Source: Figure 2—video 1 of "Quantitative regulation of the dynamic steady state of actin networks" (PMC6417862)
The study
The authors rebuild branched, lamellipodium-like actin networks from purified proteins, with no cells present. They study how actin density, network width and the disassembly protein ADF/Cofilin affect network length, combining imaging with mathematical models.

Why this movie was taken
It is the condition without ADF/Cofilin in a comparison of pattern widths. Bar-shaped patterns printed on glass are coated with an activator of the Arp2/3 complex (human WASp-pVCA), so branched actin assembles from the bars. The mix contains 6 µM actin, profilin, Arp2/3 complex and capping protein, in a chamber a few microns deep. The grey signal is fluorescence of Alexa-568-labelled actin. Columns: patterns 15 µm (left), 30 µm (middle) and 90 µm (right) wide, each 3 µm deep. The four rows appear to be repeat examples (not stated). The printed clock runs from 0 to 36 min, with distinct frames about 2 min apart (inferred). Networks are already visible at 0 min, so the exact zero point is unsure. Scale bar 15 µm.

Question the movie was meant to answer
Without ADF/Cofilin, how do the length and shape of the actin networks behave over time, and does pattern width matter?

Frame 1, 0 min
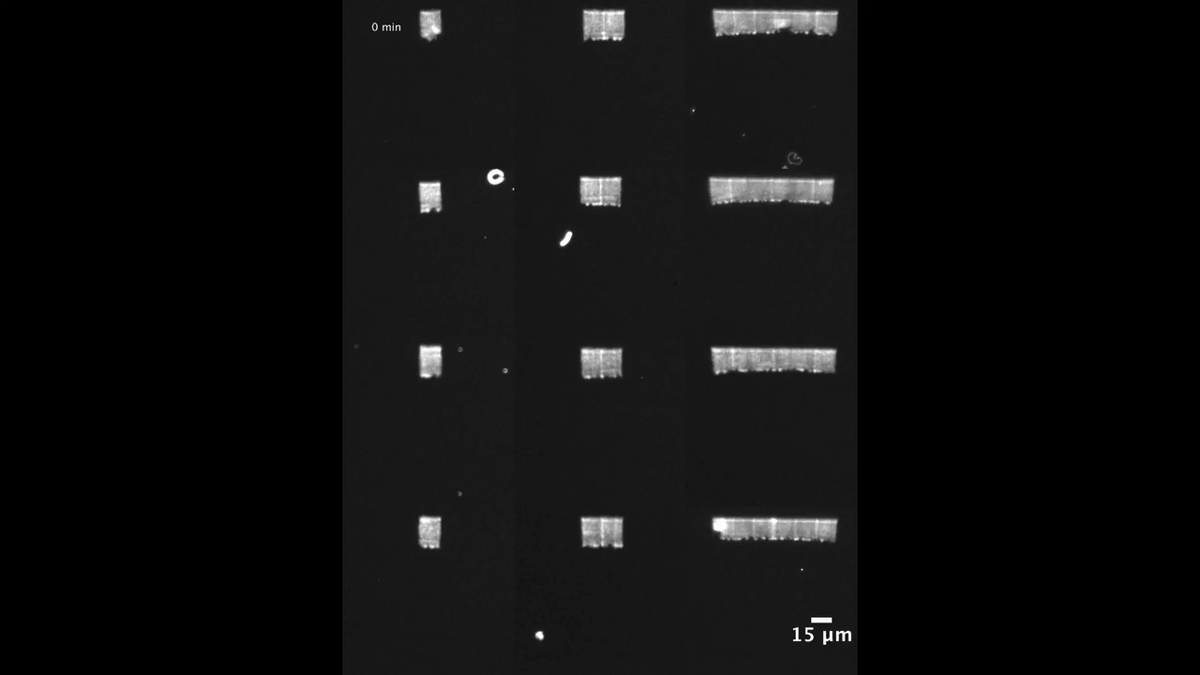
This is a stripped-down lamellipodium, built from purified proteins. WASp-pVCA on each printed bar activates Arp2/3 complex, which nucleates new filaments as branches on existing ones. Profilin-bound actin adds to their barbed ends, while capping protein soon stops each filament and keeps the mesh short and branched. Because assembly occurs at the bar, new actin should push older network outward, making the free edge the oldest part. With no ADF/Cofilin to sever and dismantle that old end, the experiment asks whether length ever settles, and whether a wider bar changes growth.

Growth is already well under way. The bright line along one side of each network probably marks the activator bar, and every network extends from it in the same direction, with a ragged, bead-studded free edge probably made during initial assembly. Streaks running from bar to free edge suggest that fixed spots on the bar nucleate denser actin persistently. The 15 and 30 µm networks are roughly 20 µm long, but the 90 µm ones are somewhat shorter, and several lag in the middle. Wide bars may be depleting actin monomers locally, with their ends better supplied by diffusion from the sides; one frame cannot prove it.

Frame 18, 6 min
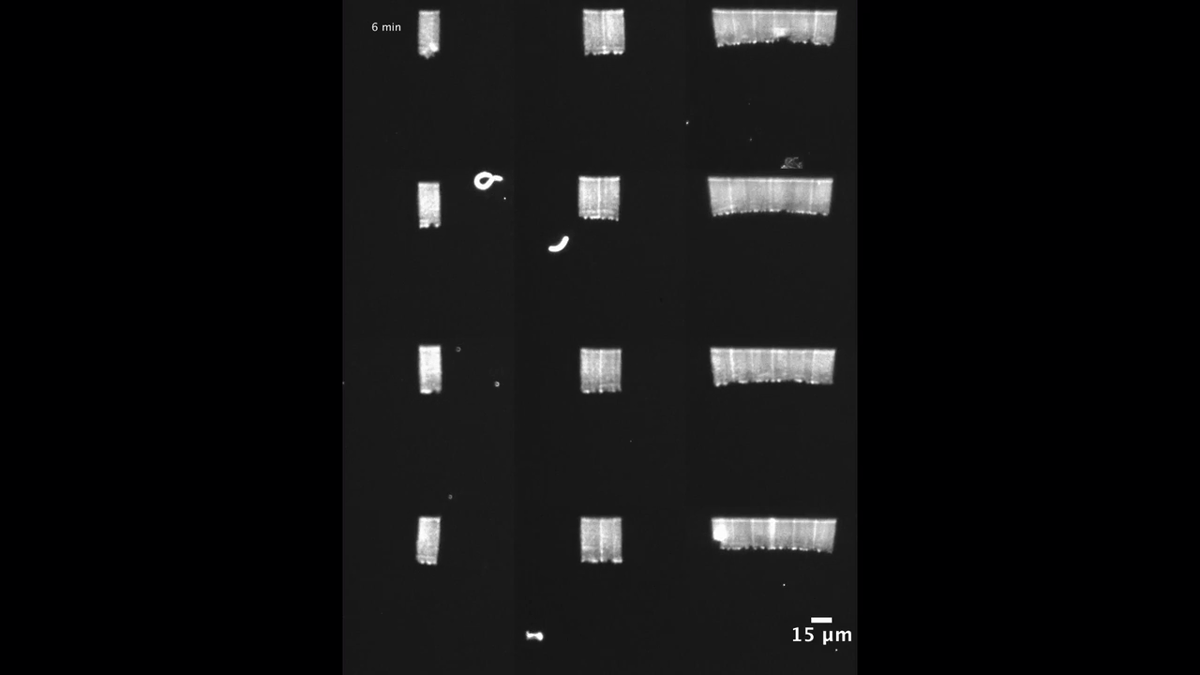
New filaments keep assembling at the bars and push the older mesh outward. The bead-studded free edge and the faint bands just behind it travel away from the bar together, a clump in the top narrow network rides out with them, and the dense streaks lengthen while staying anchored at the bar. Because the oldest edge keeps its beads and shows no erosion or dimming, net loss there is negligible, as expected without ADF/Cofilin, so length simply accumulates.

Width already affects the rate. Over 6 min the 15 µm networks gain about 10.5–12.5 µm, the 30 µm ones 10–10.5, and the 90 µm ones only about 7–8, roughly a quarter to a third less than the narrow ones. The top wide network also loses speed within the interval. The wide networks' free edges become slightly more concave and their sides lean inward, probably because faster growth at the bar's ends bends the connected mesh toward its slower middle. This fits local monomer depletion, which slowed wider networks in a very similar assay with 15, 30 and 90 µm bars (PMC5608943), although uneven activator or network density could contribute here.

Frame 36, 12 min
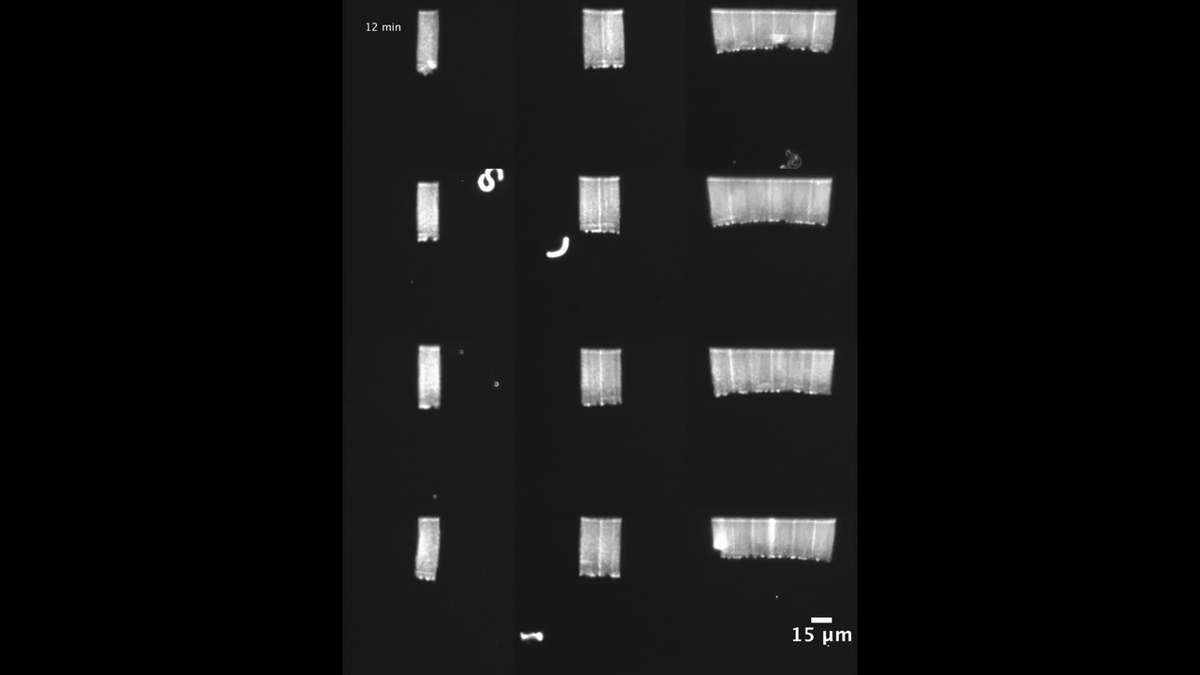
Assembly at the bars continues to outpace any loss, so every network lengthens, and the width effect is now graded. The 15 µm networks add roughly 9.5–12 µm in this interval, the 30 µm ones 8.5–9.5, and three of the four 90 µm ones 6–7. Every width has slowed by a modest 5–15%, so the slowing itself does not single out wide bars; the width-graded rates do. They fit local depletion: a wide bar consumes monomers along its whole length, probably faster than diffusion through the shallow chamber replaces them. A gentle slowing everywhere could come from depleted zones spreading around all bars. The top wide network drops further, to about 5 µm, so something beyond width is beginning to limit it.

The wide networks' concave edges deepen only slightly, by about half a micron or less, so their middles now nearly keep pace with their ends.

The beaded old edges persist without visible erosion. The bottom narrow network remains curved sideways, perhaps because growth across its bar is slightly uneven.

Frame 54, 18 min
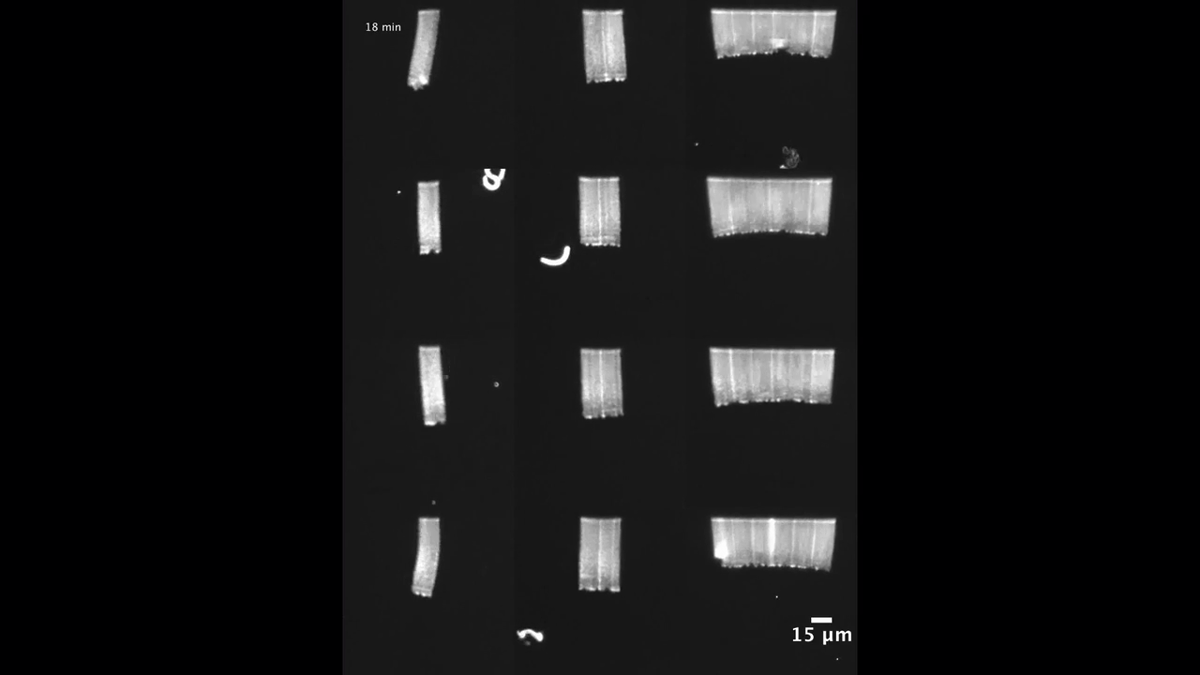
Growth at the bars continues without visible loss at the old end, so length still tracks accumulated assembly. The 15 µm networks gain roughly 9–12 µm, the 30 µm ones about 9–10, and three of the four 90 µm ones 6–7. Wide-bar rates match the previous interval, so monomer use and diffusive resupply may have reached a near-balance there. The top wide network adds only about 3 µm, and its embedded clump rides out equally slowly, placing the deficit in assembly at the bar rather than loss at the edge.

The mesh now records a change in assembly. In the 15 and 30 µm networks, actin just laid down near the bar is clearly dimmer than mesh made around 6 min, and each older stretch keeps its brightness as it moves out, so the difference is probably built in at the bar. Branching may be falling as monomers become scarcer. The top wide network, despite its low speed, keeps its density.

The narrow networks begin to swing. Around 16 min all four tips shift the same way by 2–5 µm, and by 18 min the lower three swing back about 3 µm while the top one keeps leaning. Such synchrony suggests a shared pulse of fluid movement, with persistent leans added by small growth imbalances. The 90 µm networks barely move, probably because a broad mesh resists bending.

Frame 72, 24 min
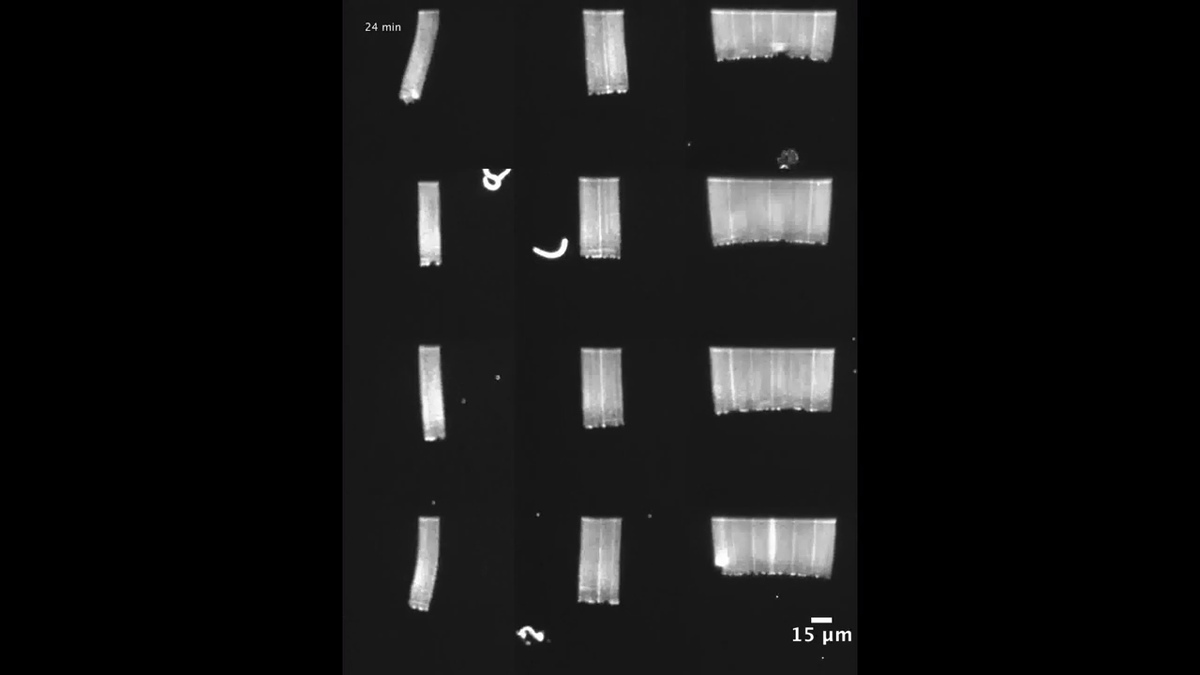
Assembly at the bars still outruns any loss, so the networks lengthen with no sign of a plateau. The 15 µm networks add about 8.5–11 µm, the 30 µm ones 7–9, and three of the four 90 µm ones 5.5–6.5, reaching roughly 60–68, 56–62 and 41–49 µm. The wide and intermediate networks, and one narrow one, slow slightly, so the suggested balance between monomer use and resupply may be incomplete. Sustained fast growth in most narrow networks argues against strong depletion of the shared actin pool.

Two embedded clumps in wide networks travel with their beaded free edges, so the mesh beyond them is not being lost. The top wide network gains only about 2–2.5 µm, less than in the previous interval: its local assembly deficit is still deepening.

The top narrow network leans further, while the third swings slightly out and back. Long, thin networks can probably pivot passively, being anchored mainly at the bar, so growth imbalance is only part of the explanation.

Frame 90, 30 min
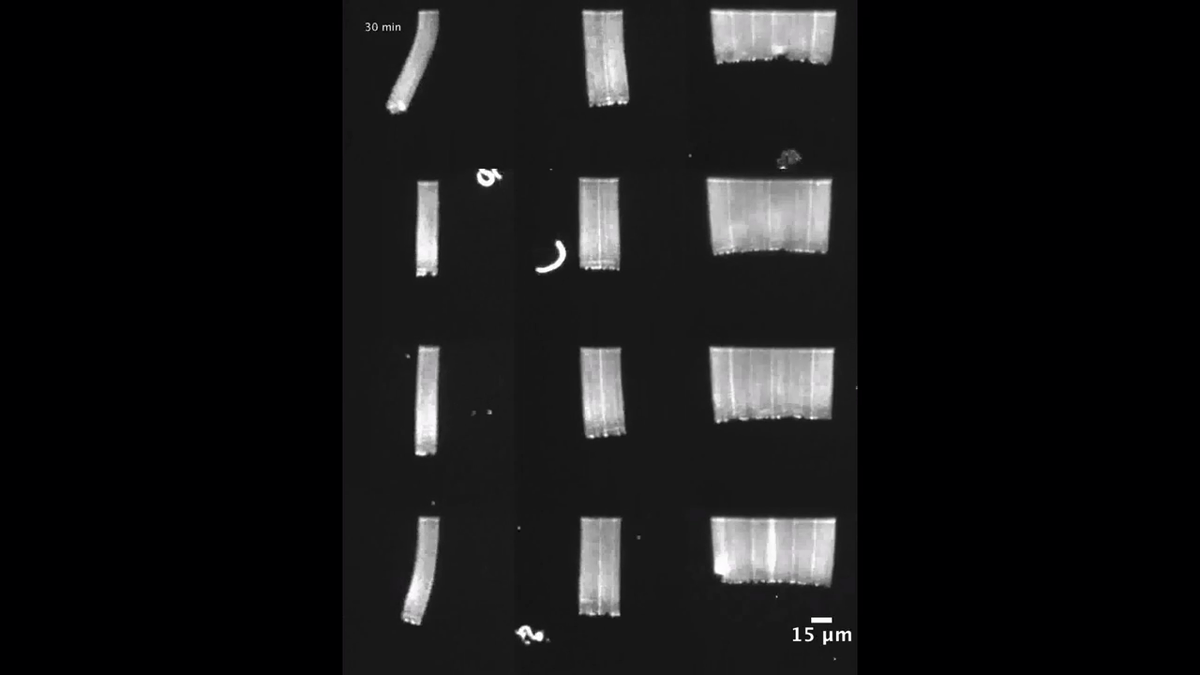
Assembly at the bars still outruns loss, so no network has reached a steady length. The 15 µm networks add about 7.5–10.5 µm, the 30 µm ones about 7–9, and three of the four 90 µm ones about 6. The wide rates nearly match the last interval, which favours a near-balance of monomer use and resupply. The top wide network gains only about 2 µm. Intact beaded edges again show no dismantling.

In networks of all three widths, older mesh is now brighter than mesh nearer the bar, by roughly 20–35% in the narrow and intermediate ones, and the bright stretch has moved outward with its material. New actin is therefore probably being laid down less densely, as if branching were falling; network height at assembly could also contribute. Bleaching alone would dim older mesh instead. The top wide network shows no such drop.

Between 24 and 26 min all four narrow tips swing the same way by about 4–8 µm, carrying the third from one lean to nearly straight; by 28 min the second and bottom ones swing back 4–6 µm. This simultaneous swing strongly supports passive pivoting in a shared fluid movement. The top network ratchets further over instead of recovering, so uneven growth or a bend set by its added mesh probably acts as well.

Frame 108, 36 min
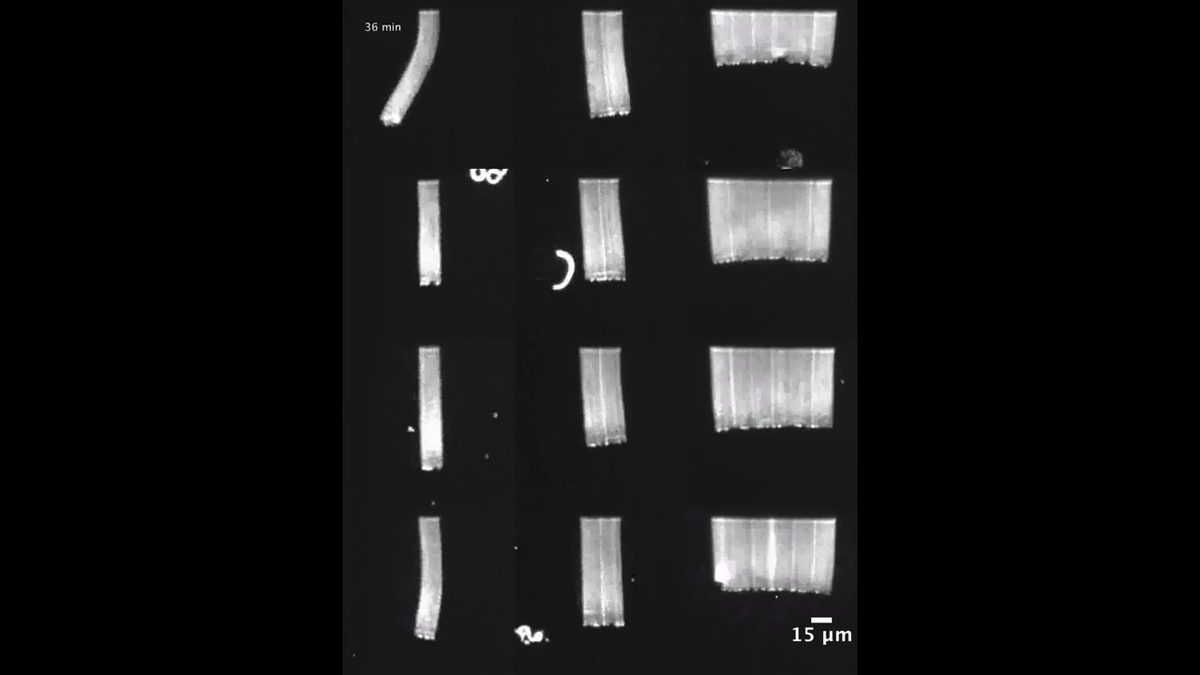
Branched actin still assembles at the bars faster than any loss, so the recording ends without a steady length. The 15 µm networks gain about 7–11 µm, the 30 µm ones 6–8, and three of the four 90 µm ones 5–6.5, reaching roughly 75–88, 69–78 and 52–61 µm. The top wide network adds only about 1.5 µm. Without ADF/Cofilin, width therefore changes how fast length accumulates but does not cap it here, and the oldest beaded edges survive throughout.

The bright stretch of the third narrow network, like those in most others, stays a fixed distance from the free edge and travels outward with its mesh, so this density difference is probably built in at assembly, not caused by focus at a fixed place. The top wide network instead keeps laying down mesh at least as dense as before, while its speed has fallen to about a quarter of its starting value.

The top narrow network leans over slightly further, then holds. In the last 2 min the lower three swing together by 4–5 µm in the opposite direction, and the 30 µm networks shift the same way by 1–2 µm. The bottom one straightens overall while bowing along its length. Fluid movement shared by these networks therefore probably causes the swings, on top of individual growth imbalances.

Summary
WASp-pVCA on each bar activates Arp2/3 complex, which nucleates actin branches. Profilin-bound actin elongates them and capping protein stops them. New mesh forms at the bar and pushes older mesh outward, so the beaded free edge is the oldest actin. Embedded clumps travelling outward show this.

At 0 min the 15 and 30 µm networks were already about 21–24 µm long and the 90 µm ones about 16–20 µm. Width mattered from the first interval: over 6 min they gained about 10.5–12.5, 10–10.5 and 7–8 µm. Growth then slowed modestly at every width but continued to 36 min, when lengths were about 75–88, 69–78 and 52–61 µm, except one 90 µm network at 37–40 µm. The oldest mesh kept its beads and brightness, so loss was negligible without ADF/Cofilin; in the companion movie with ADF/Cofilin, free ends become diffuse and shed fragments, and the 15 µm networks stay short. Newly made mesh grew less dense with time in all but that outlier. Long, narrow networks bent and swung, often in synchrony, while wide ones stayed aligned. Local monomer depletion probably explains the width effect: in a near-identical assay, measurements and modelling attribute slower growth on wider bars to it (PMC5608943). Monomers were not imaged here.

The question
Without ADF/Cofilin, networks keep lengthening and reach no steady length within 36 min. Width matters: wider networks grow more slowly. From 0 to 36 min the 15 µm networks gain about 52–67 µm, the 30 µm ones 47–56, and three of four 90 µm ones roughly 36–42. Comparing 0, 12 and 36 min shows this best. Shape also differs: narrow networks bend (18–36 min), while wide ones stay aligned with slightly concave edges.

The movie clearly answers the question about length and width over this period. It answers the cause only partly: depletion is inferred, 15 and 30 µm lengths overlap, one 90 µm network is an outlier, and growth beyond 36 min is unknown.

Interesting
1. Dense streaks recur about every 14–15 µm along 90 µm bars and once midway along 30 µm bars; 15 µm bars lack comparable streaks. Bars were probably printed as adjoining 15 µm units with extra activator at the joins. The free edge does not follow the streaks, so the connected mesh may even out local speed differences. Spacing: confident; cause: moderate. Test by imaging labelled pVCA and shifting the joins.

2. Except in the top 90 µm network, mesh laid down after about 6–12 min is progressively dimmer, by 20–35% at 30 min on 15 and 30 µm bars and less on 90 µm bars. Each stretch keeps its brightness as it moves out, so the movie works like a tape of past assembly. Branching may weaken as local monomers fall, since WASp-family activators deliver an actin monomer when Arp2/3 branches; Arp2/3 complex itself was estimated not to be depleted in the similar assay (PMC5608943). Drop: confident; cause: low to moderate, since network height could contribute. Test with labelled Arp2/3, confocal height measurements and added actin or Arp2/3.

3. The top 90 µm network slows steadily from about 6.6 to 1.5 µm per 6 min although its edge stays intact and its new mesh stays dense. It therefore incorporates far less actin than its neighbours, so its own consumption is unlikely to be the whole cause; poor local supply, competing networks outside the crop, or mechanical hindrance are possible. Slowing: confident; cause: low. Test by measuring pVCA, monomer incorporation and the wider surroundings of that bar.

4. The narrow networks' tips swing in synchrony, most clearly around 16, 26 and 36 min, by 2–8 µm. Shared fluid movement in one chamber is likely, so a momentary lean is not a measure of steering; a lean that persists, as in the top network, is a better candidate. Synchrony: confident; cause: moderate. Test by tracking passive beads beside the networks.

